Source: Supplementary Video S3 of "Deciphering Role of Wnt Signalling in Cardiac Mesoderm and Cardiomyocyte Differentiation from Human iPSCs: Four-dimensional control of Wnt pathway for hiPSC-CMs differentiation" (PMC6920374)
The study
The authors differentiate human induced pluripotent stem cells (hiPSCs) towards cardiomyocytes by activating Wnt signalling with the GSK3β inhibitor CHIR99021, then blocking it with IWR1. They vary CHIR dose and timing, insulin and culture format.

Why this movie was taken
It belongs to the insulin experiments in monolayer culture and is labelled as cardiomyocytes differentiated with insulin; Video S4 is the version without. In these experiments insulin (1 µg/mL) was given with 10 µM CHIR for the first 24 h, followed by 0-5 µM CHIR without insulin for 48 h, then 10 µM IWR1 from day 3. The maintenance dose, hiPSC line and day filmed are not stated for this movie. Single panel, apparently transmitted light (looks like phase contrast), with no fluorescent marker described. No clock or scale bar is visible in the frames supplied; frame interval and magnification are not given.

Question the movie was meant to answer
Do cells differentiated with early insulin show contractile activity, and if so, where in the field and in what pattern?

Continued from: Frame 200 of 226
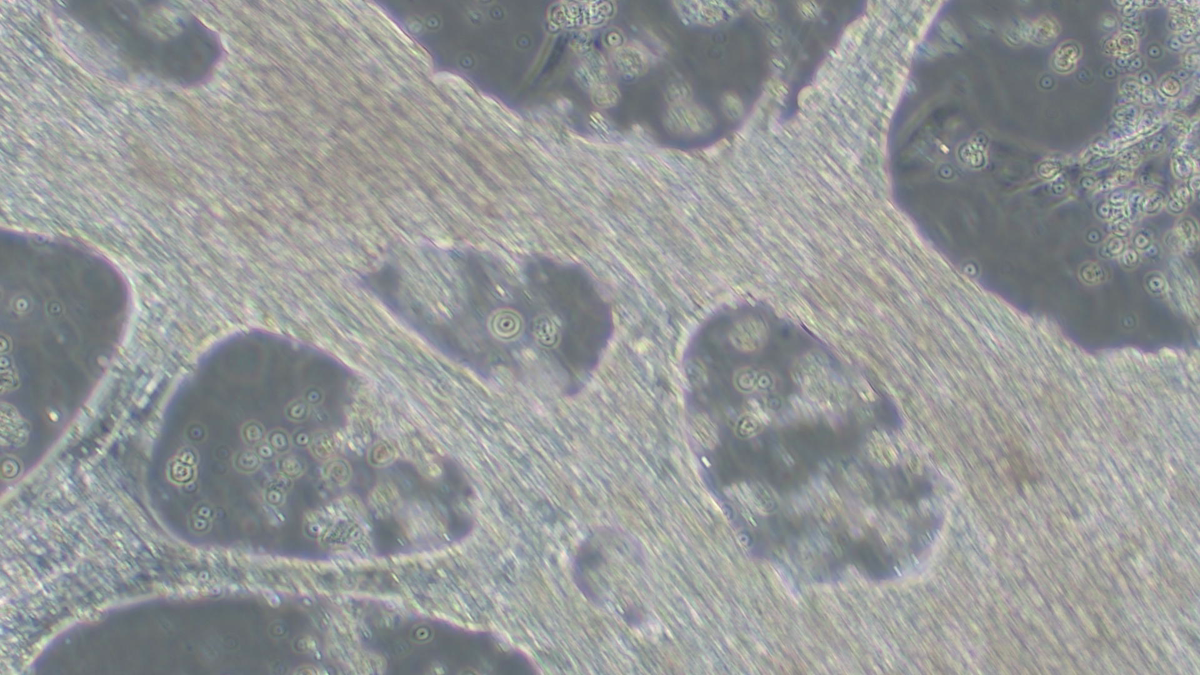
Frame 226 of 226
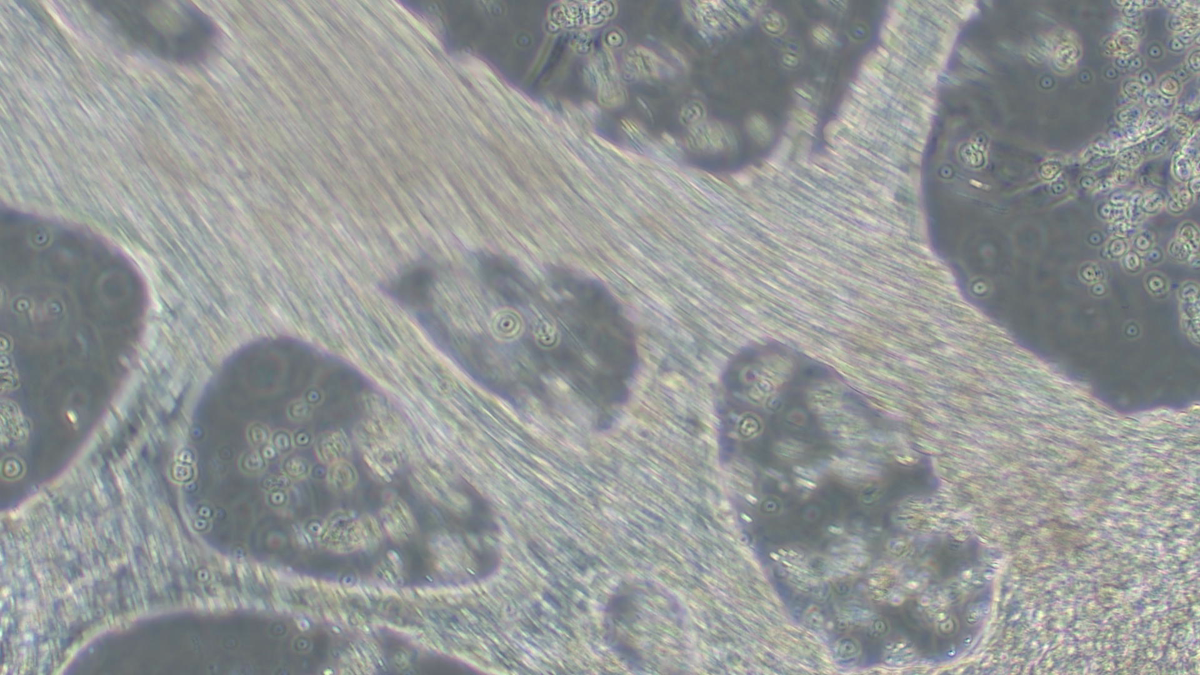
The tissue completes another full beat and is beginning the next: the return stroke caught at frame 208 recurs at 226, a cycle of about 18 frames. The upper-left and central tissue is already streaked while the lower-right cells stay grainy; at frames 213-215 the center again stops and turns before the lower-right. The upstream lead has persisted throughout.

The oval gap stretches most in the fast return at 211, to well over a quarter more than its resting length, and shortens by 215. It then holds that length through the middle of the outward slide and lengthens again only from about 221 to the pause at 224. Stretching therefore begins before the tissue reverses, as the upper-left tissue slows and stops while the lower-right is still sliding out. The surrounding cells are probably drawn out by this lag, perhaps helped by tension from an elastic attachment at the lower right, before upstream contraction stretches them further.

Early insulin is thus compatible with rhythmic, sheet-wide contraction, with intact strands to the end. Whether insulin reduced cardiomyocyte yield needs Video S4 and marker counts; where beats originate needs calcium or voltage imaging.

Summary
These hiPSC-derived cells, probably cardiomyocytes given the protocol, form a contractile sheet of joined strands around cell-poor gaps. In cardiomyocytes generally, calcium-triggered sarcomere shortening passes force across cell junctions. The sheet had slid out, back and out again by frame 18, while rounded cells on the dish stayed still. It completes 14 return strokes and starts a fifteenth at the end; where sampling is regular, beats are about 16-19 frames apart and the stroke keeps its size. Each return takes about six frames and each outward slide about twice as long, so the return is probably contraction. The slide runs at a nearly even pace and slows only near its end, so relaxation probably paces it rather than free recoil. Upper-left tissue leads both turnarounds. The region around the oval gap stretches by about a third, then shortens as downstream cells catch up.

Two of the beats, near frames 129 and 145, look abrupt, and the one between them is compressed. The tissue's motion streaks there are no longer than in ordinary beats at the same phase, so the recording probably skips frames and these are ordinary beats. Beat rate cannot be read there, and nothing in the movie shows slowing. The strands remain intact and mobile to frame 226.

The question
Yes, cells given early insulin show contractile activity, and the movie answers this clearly. All connected tissue in view moves rhythmically, while crisp rounded cells in the gaps do not. Frames 1-18 show the first reversals, and the kymograph shows repetition throughout. The pattern is a coordinated back-and-forth stroke led from the upper left: at frame 14 the center has stopped while the lower-right tissue is still streaked by motion, and at frames 64 and 226 the upper-left tissue moves while lower-right cells lag or remain grainy. Location is only partly answered, because some moving cells may be towed passively. Video S4, without insulin, shows a confluent sheet, lacking such gaps, that also moves back and forth in repeated strokes. Insulin therefore did not decide whether beating tissue appeared in these two fields. Its effect on yield cannot be judged from one field each without marker counts.

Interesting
1. Tissue around the oval gap lengthens before it shortens (frames 154-163, 189-196, 209-215). Early-contracting cells may stretch later or weaker neighbors. I am confident of the stretch, but unsure whether the delay is electrical or mechanical. Voltage or calcium imaging with strain mapping, before and after blocking contraction with blebbistatin, would help separate them.

2. The sheet slides over dish-bound cells and returns almost exactly, suggesting weak attachment here and elastic anchors elsewhere. Tension may also have opened the gaps. Sliding is well supported; the gaps' origin is a guess. Vinculin staining, laser cutting of a strand and time-lapse during gap formation would test this.

3. The direction of travel turns within each return: streaks become shallower in the upper-left strand but steeper in the center and lower right. Regions contracting one after another may redirect the pull, or strand geometry may steer a single pull. The turning is well supported; its cause is a guess. Mapping activation times across the strands, from a recording with checked timestamps, would distinguish them.

